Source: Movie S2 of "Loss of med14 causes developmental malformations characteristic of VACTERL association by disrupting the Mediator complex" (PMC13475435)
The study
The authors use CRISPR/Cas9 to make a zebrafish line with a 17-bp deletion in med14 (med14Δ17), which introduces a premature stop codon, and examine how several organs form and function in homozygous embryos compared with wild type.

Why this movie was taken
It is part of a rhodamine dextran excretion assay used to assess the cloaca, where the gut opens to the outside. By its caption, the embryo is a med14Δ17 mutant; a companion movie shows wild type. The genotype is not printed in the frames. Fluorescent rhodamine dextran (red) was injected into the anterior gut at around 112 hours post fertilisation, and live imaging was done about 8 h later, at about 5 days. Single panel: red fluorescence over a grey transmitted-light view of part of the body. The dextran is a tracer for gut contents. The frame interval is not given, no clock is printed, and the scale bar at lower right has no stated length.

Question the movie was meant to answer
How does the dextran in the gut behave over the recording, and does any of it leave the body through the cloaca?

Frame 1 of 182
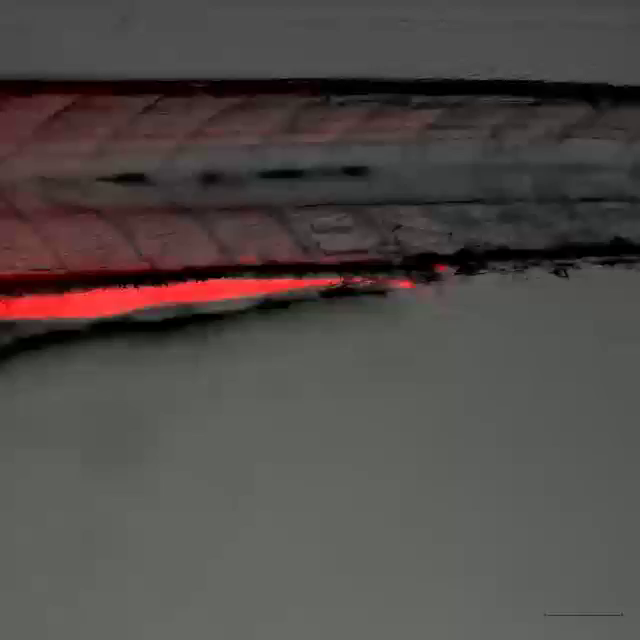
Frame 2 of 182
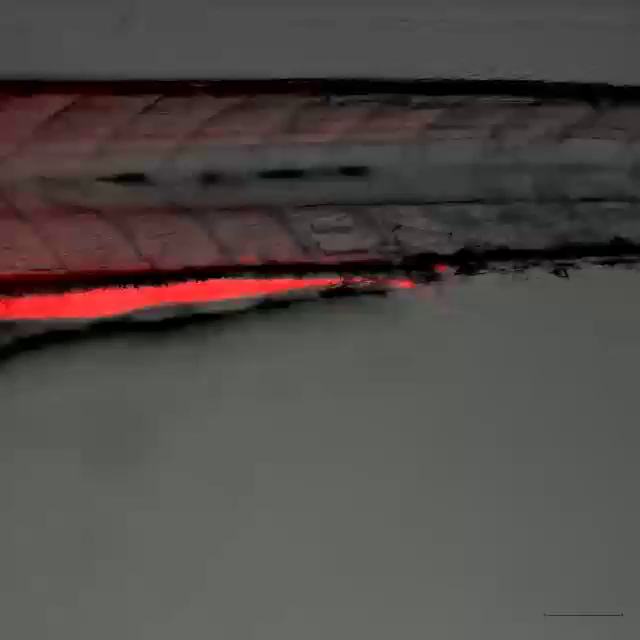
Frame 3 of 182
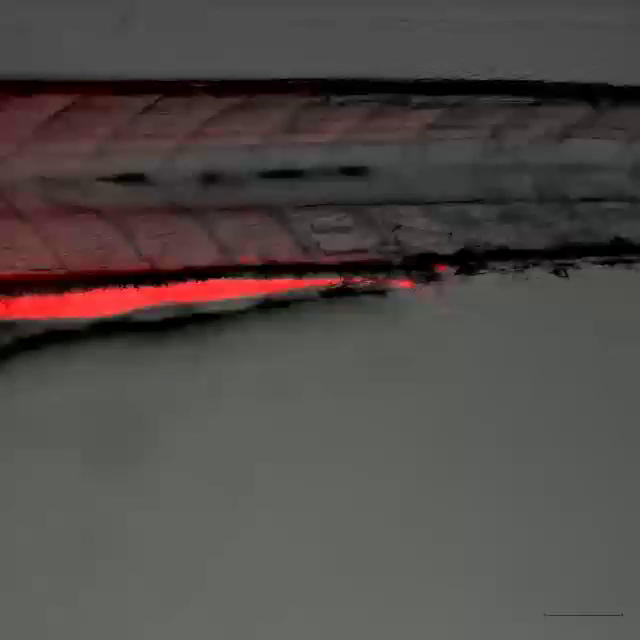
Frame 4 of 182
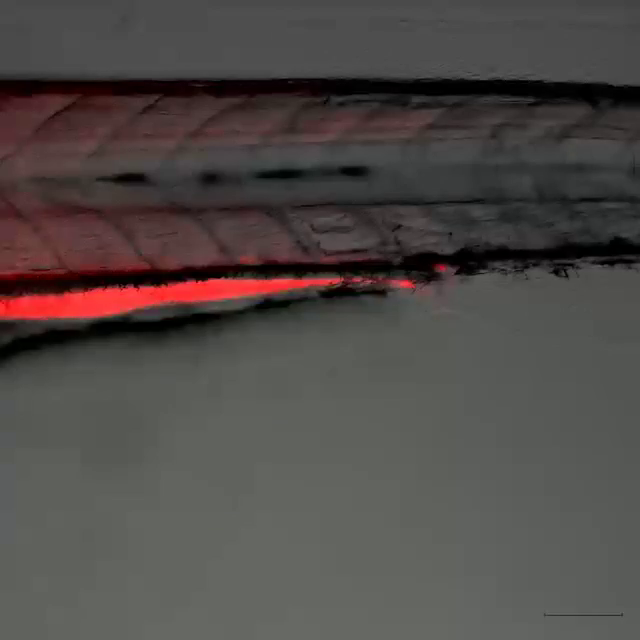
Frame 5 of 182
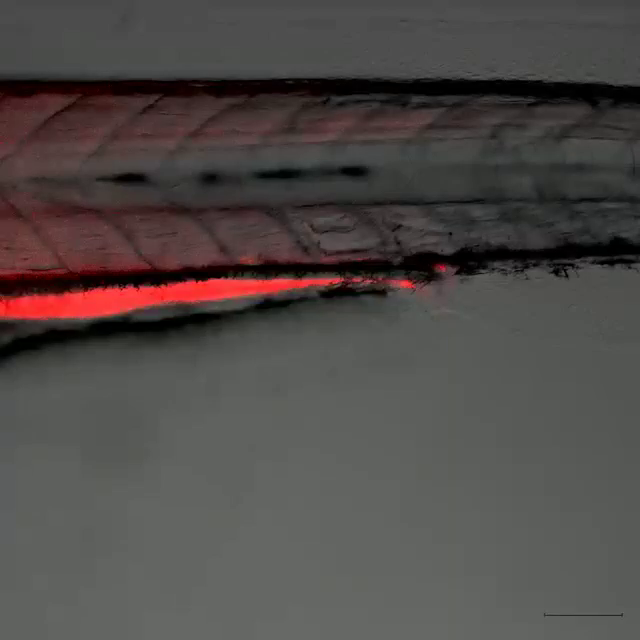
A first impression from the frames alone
The mutant hindgut is full but neither beats nor looks dilated, which suggests a motility failure as well as, or instead of, a closed exit. Seen: the dextran column keeps the same calibre, taper and end point throughout, with no contraction ring or passing bolus in the sampled frames or in the earlier notes. Known from the notes: gel-blocked normal larvae contract strongly and repeatedly (PMC8821699), and slc20a1a morphants with a closed cloaca keep peristalsis and dilate the distal gut (PMC7426641). Inference: a closed outlet alone predicts a beating, swollen gut, and this one shows neither. Med14 loss may therefore also impair enteric neurons, interstitial pacemaker-type cells or gut smooth muscle. Retention in this assay would then not be a clean readout of cloacal patency.

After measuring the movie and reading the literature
Mutant fish hindgut is full but motionless
In the three filmed fish embryos lacking working Med14 the dye-filled hindgut shows no detectable squeezing, while one normal and one rescued embryo pump dye out repeatedly, so failure to empty may reflect a still gut as well as a blocked exit.

The tests that would settle this could not be run: no film shows an open mutant exit or a blocked normal one, no frame interval is given, and no neuron or muscle label exists in what I read. What remains is a pattern in five embryos.

A gut that cannot empty may have a shut door, or nothing pushing. The paper reads retained dextran as failure of the cloaca to open. The first reader noticed that this gut also seemed not to push.

The stillness is real within limits. Through frames 21-182 the column varies by 0.22 px SD on a 20 px calibre, and the gut wall moves no more than the body edge. Added constrictions of 1 px were recovered and 0.5 px were not, so weak ripples are not excluded. The same measures find movement where it is visible: wild type varies by 1.90 px SD with 10 vent pulses, and the mutant given normal human MED14 shows 9 pulses. All 3 of 3 non-rescued mutants, including the GFP and I550V embryos, are still; 2 of 2 others move.

Two parts of the observation need narrowing. S2 is narrower than wild type, in line with the paper's 'possible narrowing', but the GFP mutant is about as wide as wild type. And the column's end is not fixed: red in the last limb rises from 17.3 to 29.6 while the upstream lumen changes about 1%. A smaller rise in the GFP mutant suggests that compression explains part of it. No dye reaches the bath. Slow creep without contraction is the simplest reading; it does not show an open exit.

The interpretation is partly supported. A closed exit need not stop movement: slc20a1a morphants keep peristalsis and dilate, and gel-blocked larvae keep contracting. Mediator loss has a precedent: med24 (lessen) mutants have fewer distal enteric neurons and delayed motility, and a med14 null arrests by two days. General immaturity is therefore at least as likely as a specific enteric defect. But stillness and non-emptying coincide in 5 of 5 films, with one embryo per condition, and tail-vessel flicker could not prove viability.

In the passages read, the paper mentions peristalsis only in wild type; its anatomical evidence of blockage stands. The useful correction is modest: in these films excretion alone does not isolate cloacal patency. The decisive test is filming mutant gut wall at a known rate, with a contractile stimulus and neuron and muscle staining.

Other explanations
1) Recording too short or movements below 1 px: about 25%. For: mean interval between strong events in normal 8 dpf larvae is 175 +/- 105 s and the interval here is unknown; 0.5 px constrictions are invisible to the filter. Against: S1, with the same number of frames as S2, shows 10 vent pulses, and S3 and S5 stay still over 399 kept frames; counts only if intervals are similar.
2) Closed exit alone stills or stiffens the gut, or leaves an isovolumic lumen with little calibre change: about 20%. For: complete confounding, 5 of 5. Against: agarose-blocked larvae show repeated strong events (8 dpf, acute block); slc20a1a morphants keep peristalsis.
3) Poor health or different anaesthesia: about 12%. For: S2 tail-strip flicker equals muscle (0.47 against 0.43) and its tissue has a red haze. Undecided: pigment covers 28% of that strip. Against, weakly: S3 tail kymograph has drifting streaks and S5 flickers, but neighbour correlation is low in all four movies tested (0.08-0.16), so flow is not proven in any.
4) Frozen or compression-smoothed file: about 3%. Frames differ and the terminal red rises.

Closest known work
Nearest: PMC7859111 (passages opened), a review reporting that zebrafish lessen = med24, another Mediator subunit, has fewer distal enteric neurons, delayed onset of intestinal motility and disturbed interstitial cells. Same: Mediator loss and weak gut movement. Differs: subunit; no cloacal block in the passages read; primary papers not opened. Left as new: only that 3 of 3 filmed med14-deficient embryos lack visible hindgut contraction and that this confounds the excretion assay.
PMC4400641 (passages opened): med14 null logelei, arrest by 2 days, lgr4 lost; gut motility not in passages read.
PMC4640375 (passages opened): med14 in neural-crest differentiation (jaw, pigment); enteric neurons only named as a lineage.
PMC7426641 (passages opened): slc20a1a morphants, closed cloaca, peristalsis unchanged, distal gut dilated. Same excretion defect, opposite motility and calibre.
PMC8821699 (passages opened): agarose-blocked normal larvae, repeated strong events; acute block, 8 dpf.
PMC5130169 (abstract only): ret mutants, no intestinal neurons, reduced peristalsis.

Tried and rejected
First calibre run used wrong crops for S4 and S5 and crashed on S5; redone. First S5 trend regions missed the gut; redone. Contraction rhythm in S2: power sits at long periods (81, 54, 40.5 frames), read as drift or slow filling; a very slow rhythm is not excluded. Constrictions of 0.3 and 0.5 px: not detectable. Tail-vessel flicker as a sign of life: inconclusive. S5 red haze beyond the vent falls slightly (10.1 to 8.8) without pulsing, so not taken as expulsion during the recording; its origin is unknown and earlier leakage is possible. Dilation across all mutants: inconsistent (S2 narrower, S3 similar to WT). Searches for med14 with enteric neurons or motility gave no direct report.

